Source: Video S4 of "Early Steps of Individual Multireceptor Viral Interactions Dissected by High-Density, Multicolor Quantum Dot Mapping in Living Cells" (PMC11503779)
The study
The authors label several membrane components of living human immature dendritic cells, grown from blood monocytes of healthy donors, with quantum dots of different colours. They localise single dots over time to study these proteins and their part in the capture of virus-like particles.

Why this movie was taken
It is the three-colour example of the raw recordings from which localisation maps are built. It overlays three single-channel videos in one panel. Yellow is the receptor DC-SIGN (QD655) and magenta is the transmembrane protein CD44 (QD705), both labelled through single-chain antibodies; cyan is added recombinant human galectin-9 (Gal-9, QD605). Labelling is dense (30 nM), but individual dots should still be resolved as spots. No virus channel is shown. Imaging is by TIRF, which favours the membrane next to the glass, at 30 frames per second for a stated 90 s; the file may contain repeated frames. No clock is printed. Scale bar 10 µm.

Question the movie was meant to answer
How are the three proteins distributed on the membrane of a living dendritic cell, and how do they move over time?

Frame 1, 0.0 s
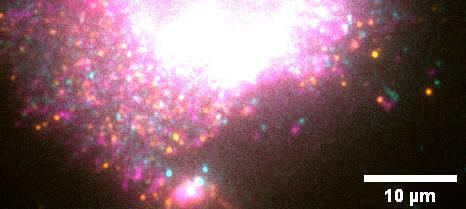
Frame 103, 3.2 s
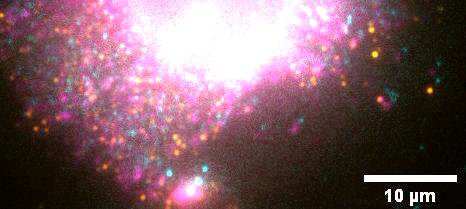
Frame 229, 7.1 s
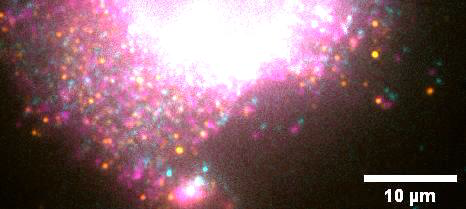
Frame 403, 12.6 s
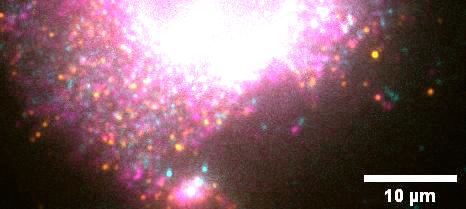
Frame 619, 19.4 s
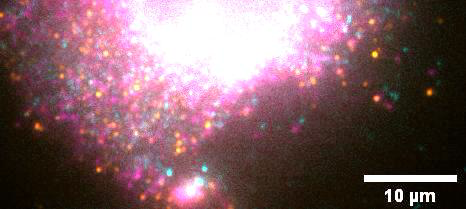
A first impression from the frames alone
One cell carries a frozen three-protein edge around a fluid interior. The interior patterns of all three proteins are renewed within tens of seconds, while the lower margin, tip and far rim keep nearly the same spots for the whole movie. My notes found that about 60% of fixed CD44 spots have a fixed galectin-9 partner after alignment, against 5% by chance. A membrane protein, an antibody-labelled lectin and a soluble lectin would not normally all stop at the same sites. Adhesion sites, a glycan-lectin lattice pinned to cortex or glass, or multi-label membrane debris could explain it (inference). If the sites belong to the cell, they could be pre-formed multireceptor platforms.

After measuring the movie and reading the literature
Fixed multi-label spots at cell edge and glass
In one dendritic cell filmed for 90 seconds, labelled spots along parts of the edge stay put while those inside reshuffle, but equally fixed spots sharing two or three labels also sit beyond the visible cell, so attachment to the coated glass is a likelier (untested) cause than a special receptor platform.

The decisive tests could not be run: there is no membrane, actin or adhesion marker, no galectin release, and no cell-free or detached-cell recording. The cause therefore stays inferred. What can be tested is whether the fixed edge exists and whether it belongs only to the edge. The raw single-channel videos of this one cell allow both.

The contrast exists. Across 81 s the interior loses its pattern in every channel (correlation 0.01-0.05), while the lower margin keeps 0.54-0.84 and the bright tip 0.91-0.96. A nearly empty box also scores 0.39-0.79, so I counted sites instead: 0.16-0.30 fixed sites per square micrometre at the lower margin and upper-right rim, 0.01-0.03 inside. The left rim partly renews, and changing spots still occur at the margin. The edge is partly fixed, not frozen.

Co-location is above chance after a channel offset of about 1 um is corrected: 32 of 78 fixed CD44 sites have a Gal-9 partner, against about 2% locally by chance. But it is not particular to the edge: 7 of 14 at the lower margin, 5 of 16 at the upper right, 9 of 18 beyond the visible cell. 'Three-protein' is too strong: 9 of 40 fixed DC-SIGN edge sites have a Gal-9 partner. Moving interior spots also co-vary between channels.

At three sites the colours move together by clearly more than the shared drift, as one object would; at two margin sites the partners move differently. Position correlations elsewhere lack a shuffled control. Crosstalk alone does not fit intensity ratios of 0.08-42 and mostly uncorrelated traces, though faint partners may be leakage.

Cells sat on polylysine-coated glass without serum and were washed once after Gal-9; faint lines extend outward from the cell. I infer labelled membrane or fibres held to the glass (about 55%). Sites are roughly 2-5 times denser at the margin than beyond it, so pinning in the living edge remains open (about 25%). 'Beyond the cell' is itself judged from low background and few moving spots.

A second cell, in S5, shows a weaker gradient: 28 s correlation about 0.3 in the outer micrometre, 0.07-0.14 deep inside, and fixed spots beyond the cell; the edge value may be inflated by the density fall-off. That is two cells in all.

In the text and figures I opened, the paper shows hotspots and slow fractions but no edge map or off-cell count; six figures were read by caption only. Edge-biased immobility is known for Siglec-1 in mature dendritic cells. The main value is a caution: persistent multi-label spots need an off-cell control.

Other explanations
1. Cortex-pinned receptor-lectin sites in the living edge (adhesions or a Gal-9 lattice), about 25%. For: higher density at the edge; in S5 correlation at 28 s is 0.33/0.29/0.30 (DC-SIGN/CD44/Gal-9) in the outer 1 um and 0.07/0.14/0.07 deeper than 4 um. Against: fixed partnered sites exist beyond the cell too; most upper-right DC-SIGN sites lack partners (CD44 at most 3, Gal-9 4 of 22). The S5 gradient may be inflated because the density falls off inside the edge zone; not controlled.
2. Mixed label aggregates or labels directly on glass, about 15%. For: single-colour fixed spots beyond the cell (DC-SIGN 149 vs CD44 3.8 and Gal-9 1.4). Against: the blank box has almost none; but uneven sticking is not excluded.
3. Crosstalk or broad autofluorescence as main source of partners, about 5%. For: authors state 5-10% crosstalk; faint DC-SIGN partners at about 0.1-0.2 of Gal-9 fit leakage; frame-to-frame changes correlate 0.44 at one site. Against: ratios span 0.08-42 and traces are mostly uncorrelated (medians 0.06-0.12).
Against any fixed-site-only reading: moving interior spots co-vary between channels (0.15-0.20 same frame, about 0.01 after 1 s); leakage, shared membrane motion or co-diffusion could give this.

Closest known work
Nearest opened: PMC10065798 (Siglec-1, eLife 2023; passages read). Same: tracking in human dendritic cells finds immobile or confined receptors preferentially near cell edges. Differs: in mature cells only (more even in immature cells), another receptor, one protein. Left as new: edge-biased fixed sites for CD44, DC-SIGN and Gal-9 in two immature cells, and equally partnered fixed sites beyond the visible cell.
PMC11503779 (source, opened): same recordings; hotspots and slow fractions, not edge location or spots beyond the cell.
PMC12456409 (JCB 2025; passages read): Gal-9 interacts with and organises CD44 in dendritic cells; no fixed edge sites in passages read.
PMC11473597, PMC7617726 (not opened; abstracts in search): membrane structures on retraction fibres of migrating cells.
Earlier DC-SIGN microdomain mobility work is recalled from memory; searches did not return it.

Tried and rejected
Unmixing the composite was dropped in favour of S1-S3. A whole frozen rim: rejected, left rim partly renews. Crosstalk as sole cause: rejected by intensity ratios and traces. Stage drift as cause of fixity is irrelevant (tens of nm), but it weakens the position correlations of a check. Pattern correlation alone was not trusted because the blank box also scored high, so sites were counted. S11 opened, no edge.

